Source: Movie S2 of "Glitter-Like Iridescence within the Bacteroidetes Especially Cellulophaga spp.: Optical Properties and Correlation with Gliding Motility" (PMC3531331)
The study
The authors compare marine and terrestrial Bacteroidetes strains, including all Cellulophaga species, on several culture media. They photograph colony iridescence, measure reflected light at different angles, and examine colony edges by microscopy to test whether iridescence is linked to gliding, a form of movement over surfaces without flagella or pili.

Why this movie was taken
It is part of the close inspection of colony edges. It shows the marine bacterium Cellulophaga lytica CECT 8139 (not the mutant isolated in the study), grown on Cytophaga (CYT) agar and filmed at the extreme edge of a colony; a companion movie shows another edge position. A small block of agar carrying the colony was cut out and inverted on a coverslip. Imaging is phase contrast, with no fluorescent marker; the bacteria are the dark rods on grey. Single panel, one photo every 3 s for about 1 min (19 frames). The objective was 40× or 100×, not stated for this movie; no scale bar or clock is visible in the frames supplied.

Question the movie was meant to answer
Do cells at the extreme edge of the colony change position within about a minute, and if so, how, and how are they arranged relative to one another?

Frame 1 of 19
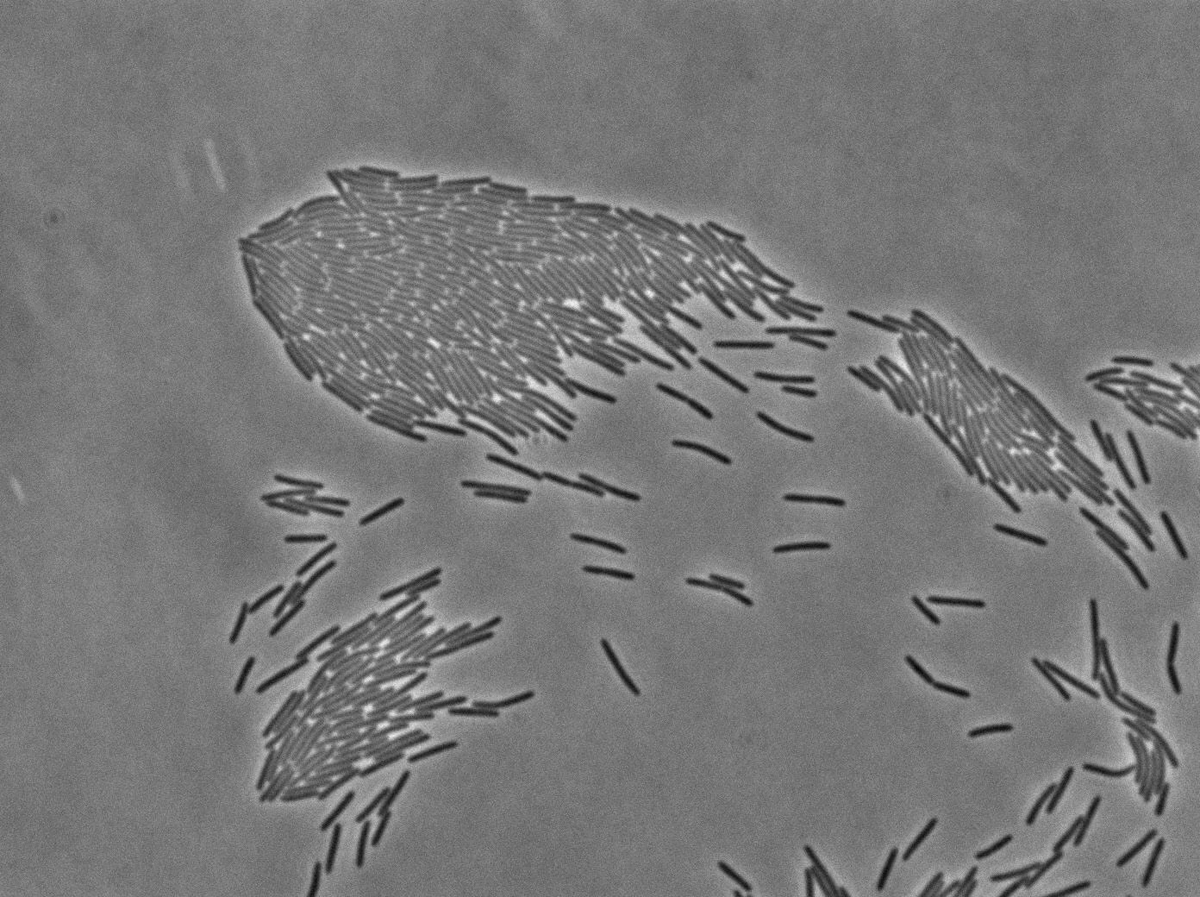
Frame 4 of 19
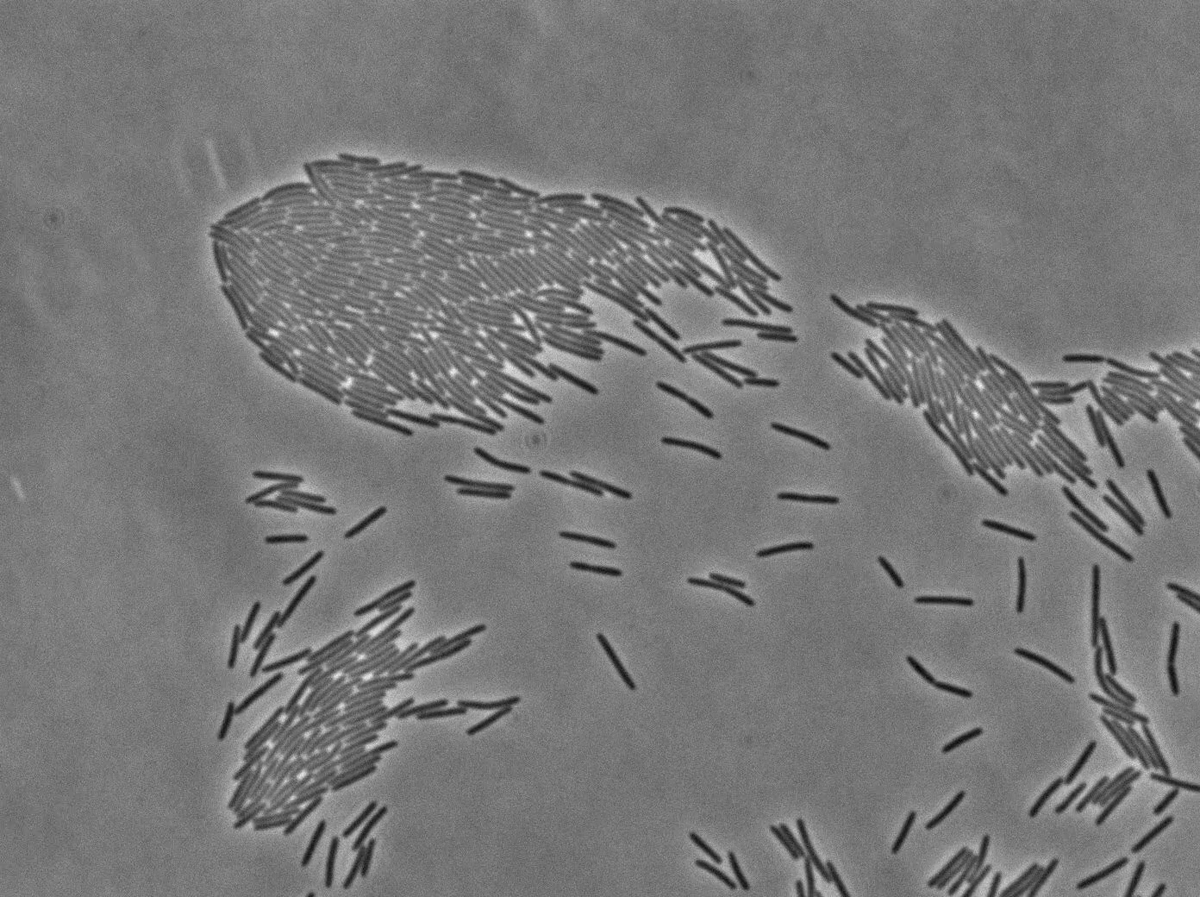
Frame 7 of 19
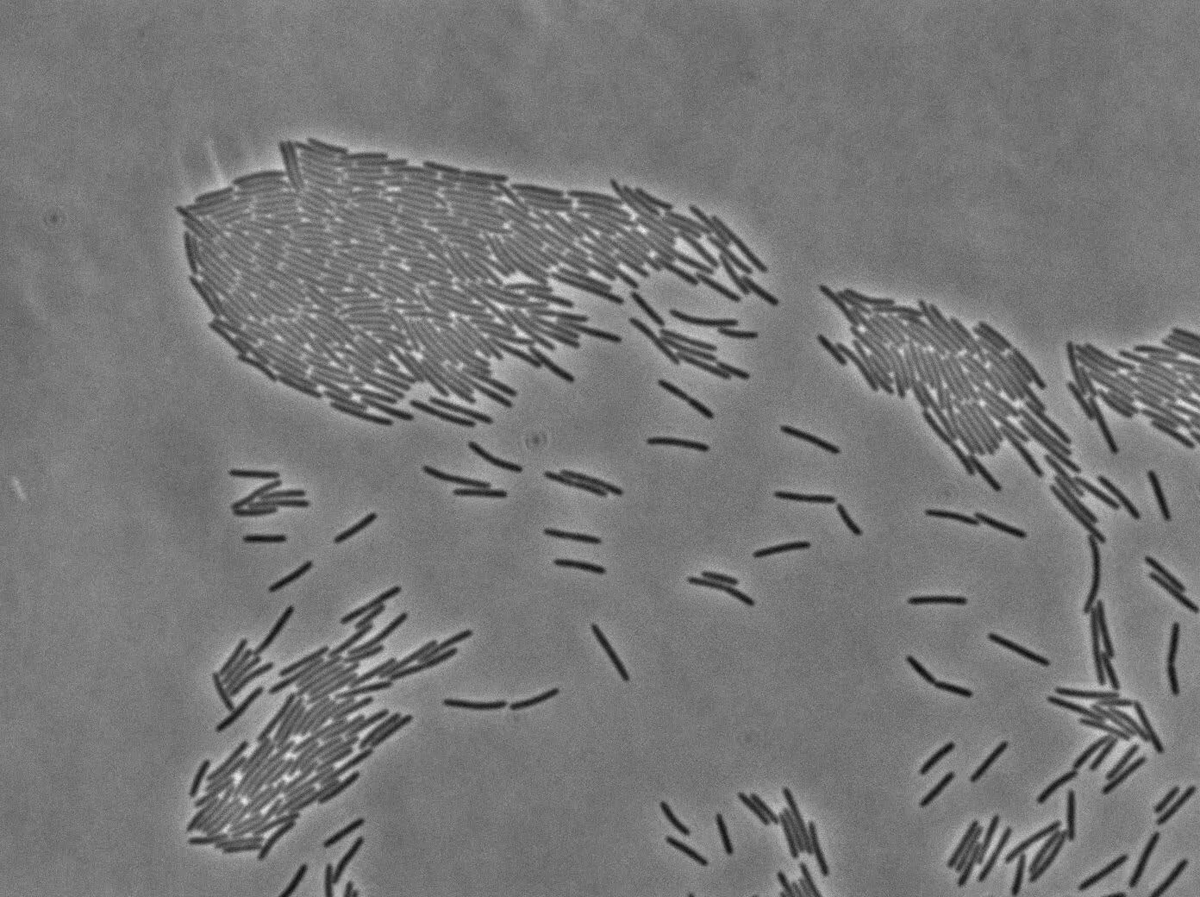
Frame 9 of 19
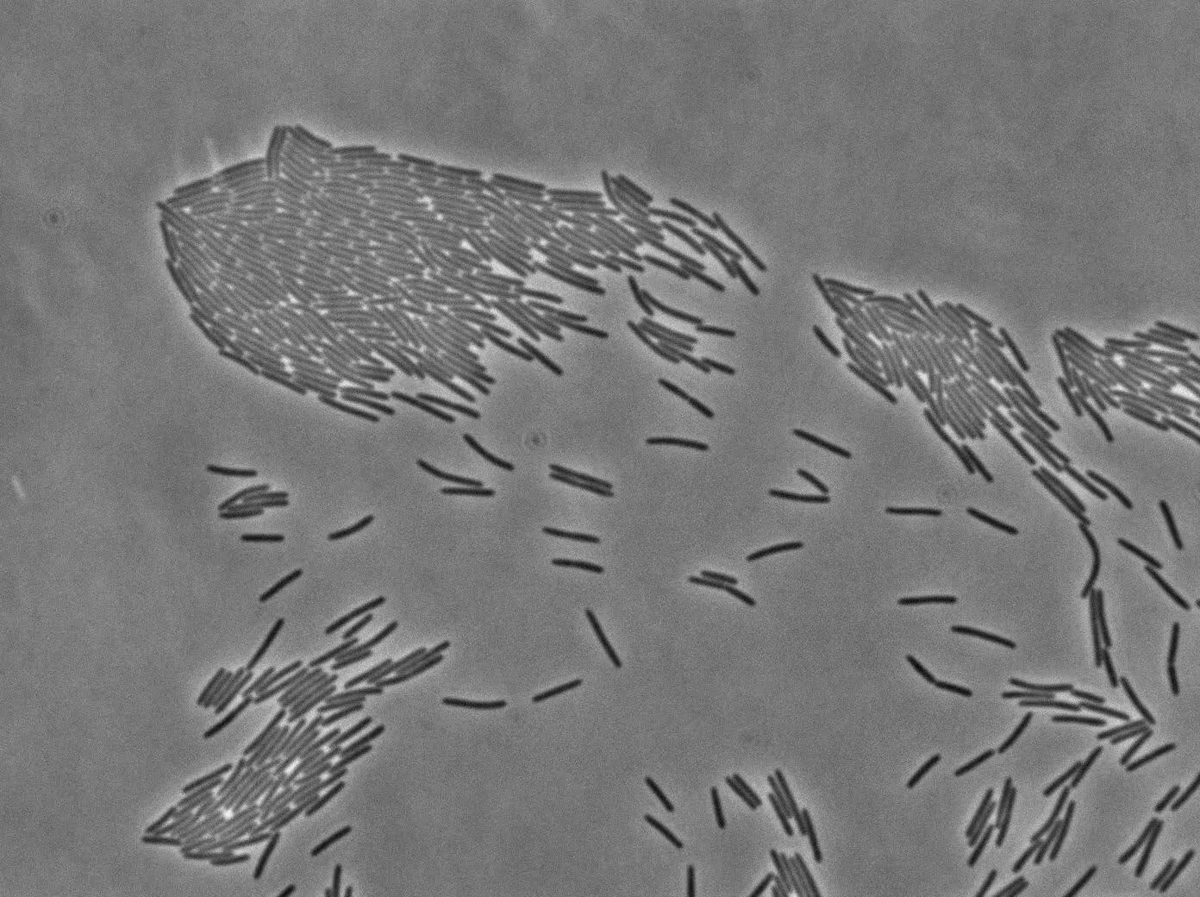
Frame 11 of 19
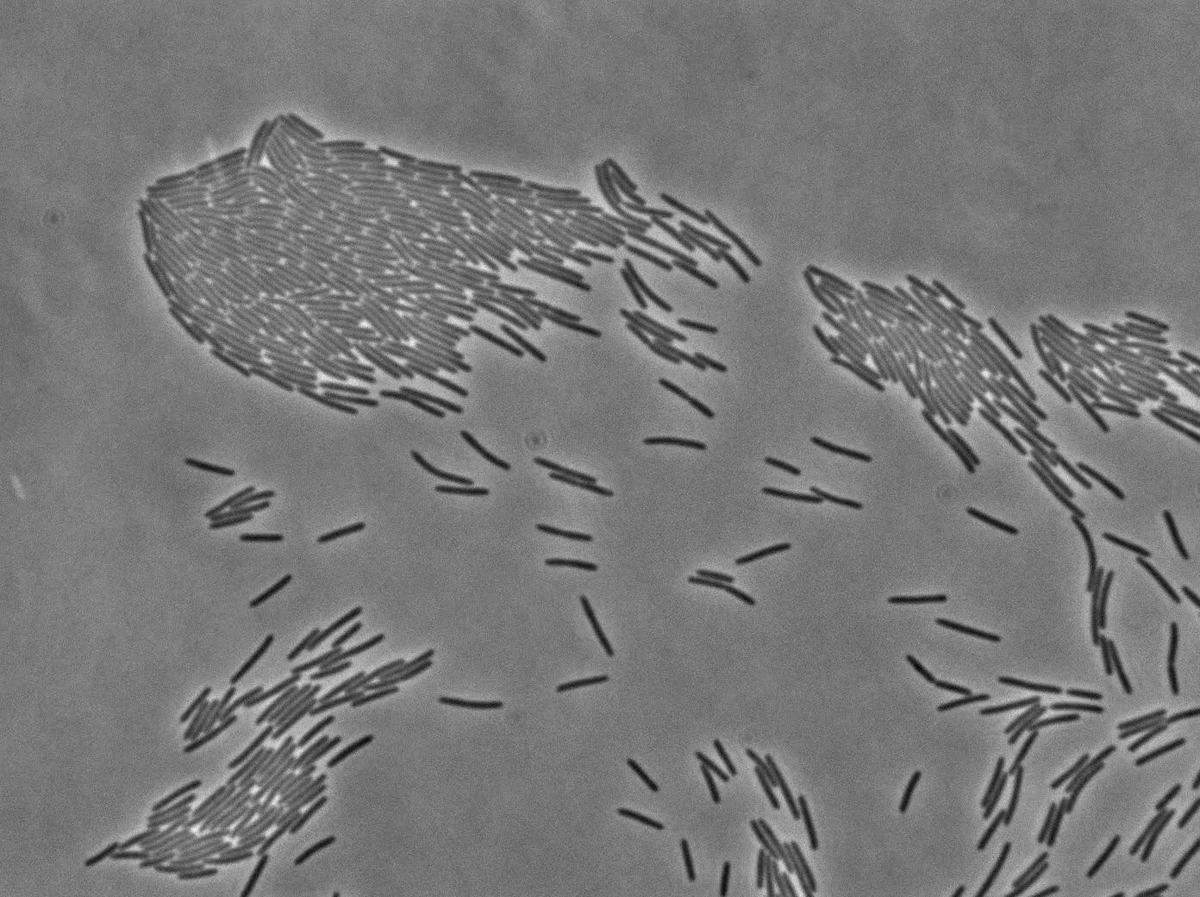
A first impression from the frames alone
Crosswise buds appear only on the outward-facing flank of the rafts. Seen: the large raft's front bud grows from a few crosswise rods at its rim in frame 1 to a rounded fan. A second, spike-like bud near its tail is clear from about frame 9. The far raft gains a fan by frames 15-19. All three are on the side facing empty agar, which is the same side relative to travel. No comparable fan forms on the inner flanks, which fray into parallel loose rods instead. Inference: this could reflect free space, wetter agar or a nutrient gradient outside, or a consistent turning bias of gliding cells. It could be a route by which motion along the rim is turned into outward spreading.

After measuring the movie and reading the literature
Gliding bacterial rafts sprout toward empty agar
In one one-minute film of a gliding colony's edge, three of three clear sideways outgrowths, on two rafts of aligned bacteria, pointed toward bare agar, but these rafts all travel the same way round the edge, so the film cannot say whether empty space, being the forward side, a turning habit or chance decides the side.

Two tests this claim needs could not be made. No raft travels the opposite way round the rim, so side and direction cannot be separated, and the film is too short to show whether outgrowths become new rafts. A measured comparison of outward and inward flanks was tried and failed its own checks; the few values it returned showed no outer excess.

What is seen is this. At the edge of a Cellulophaga lytica colony, cells travel as flat rafts of parallel rods. Three of three clear outgrowths, on two of the three upper-rim rafts, face bare agar. On the large raft a few misaligned rods in frame 1 become a rounded fan, about 65 px high by eye in frame 19. A second bud near its tail turns about 42 degrees clockwise from frame 7, or 28 if a small frame-5 patch is taken as the start. The fan at the right belongs to the third raft, whose leading end swings about 45 degrees; optical flow agrees in all eight steps after frame 11. It is a turning front rather than a flank bud. The raft between does not bud. Static marks stay still, and two apparent missing photos exaggerate late growth.

'Only' is too strong. I saw no fan on the fraying lower flank, but about three rods protrude from the opposite, lower-left rim in frames 18-19.

The cause is untested. The large raft moves left and up, and its neighbour about equally left and up, so the outward flank is also a forward side and the fraying flank a trailing one. A strong general turning habit is unlikely: 38 moving loose rods average +2.5 degrees (interval -2.3 to 8.3) and the field shows no net rotation. A bias limited to raft fronts survives. I favour local escape of misaligned rods into open, forward-facing space followed by alignment of neighbours (about 55%), although the bud-free neighbouring raft shows that free space is not enough. Chance remains serious with three events.

The companion movies cannot test it. The source reports moving clusters only; its Figure 4b appears to show this raft near frame 3, with the first crosswise rods unremarked. The nearest opened work describes radially bursting, rotating micro-swarms in another glider, Capnocytophaga ochracea. What is new is a description from one field, not a rule.

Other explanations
(a) Right-hand (clockwise in image) turning of gliding cells or raft fronts. FOR: the 2 of 3 outgrowths with a measured angle turn clockwise, 28-42 and about 45 deg. AGAINST: 38 moving free-cell tracks average +2.5 deg, bootstrap 95% -2.3 to 8.3, median -0.4; whole-field median rotation per step is within about 0.33 deg of zero and the large raft has no steady rotation. This makes a strong general bias unlikely but does not test one confined to raft fronts, because all rim rafts have the exterior on their right. About 15%. (b) Outside cue (nutrient, moisture film, slime): no measurement either way; about 10%. (c) Chance side: 3 events on 2 rafts is few and not independent, and a small opposite protrusion exists; about 20%. (d) Imaging artefact: against, since static marks do not move with the rods; below 1%.

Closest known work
Nearest: PMC11773418 (passages opened), Capnocytophaga ochracea, another T9SS glider: micro-swarms expand radially, form flower-like jagged shapes, split, and show a slight counterclockwise bias. Same: outward bursting and rotation of gliding groups. Differs: other species, larger scale, no comparison of raft flanks; handedness cannot be matched without knowing camera orientation. PMC3531331 (source, passages opened): same strain and movie, reports moving clusters only. PMC4730217 (passages opened): same strain, collective motion and ordered cell groups; no side-specific buds in passages read. PMC8481357 (passages opened): F. johnsoniae moving spherical microcolonies, not flat rafts. PMC12376047 (passages opened): C. lytica at the leading colony edge; no bud side found. Nakane et al. on Flavobacterium vortices: seen only as a reference in PMC11773418, not opened. Left as new: a description, from one field, of fan-like outgrowths on C. lytica rafts all facing bare agar; not a rule.

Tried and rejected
General turning bias by free-rod tracking and optical flow: none found in Movie S2; the flow measure did detect the visible turn of the third raft. Movie S1 tracking: 4 moving tracks, mean -9 deg with interval -27 to 7, too few to use. Automatic bud detection by outline opening: missed the visible front bud, discarded. Flank crosswise fraction: raft outline fragmented in most frames; where it returned values, outer and inner were similar (for example 0.137 and 0.174 in frame 19), which does not support an outer excess but is unreliable. Two runs gave no output. Tests needed and not possible here: rafts travelling the opposite way, and a longer film.

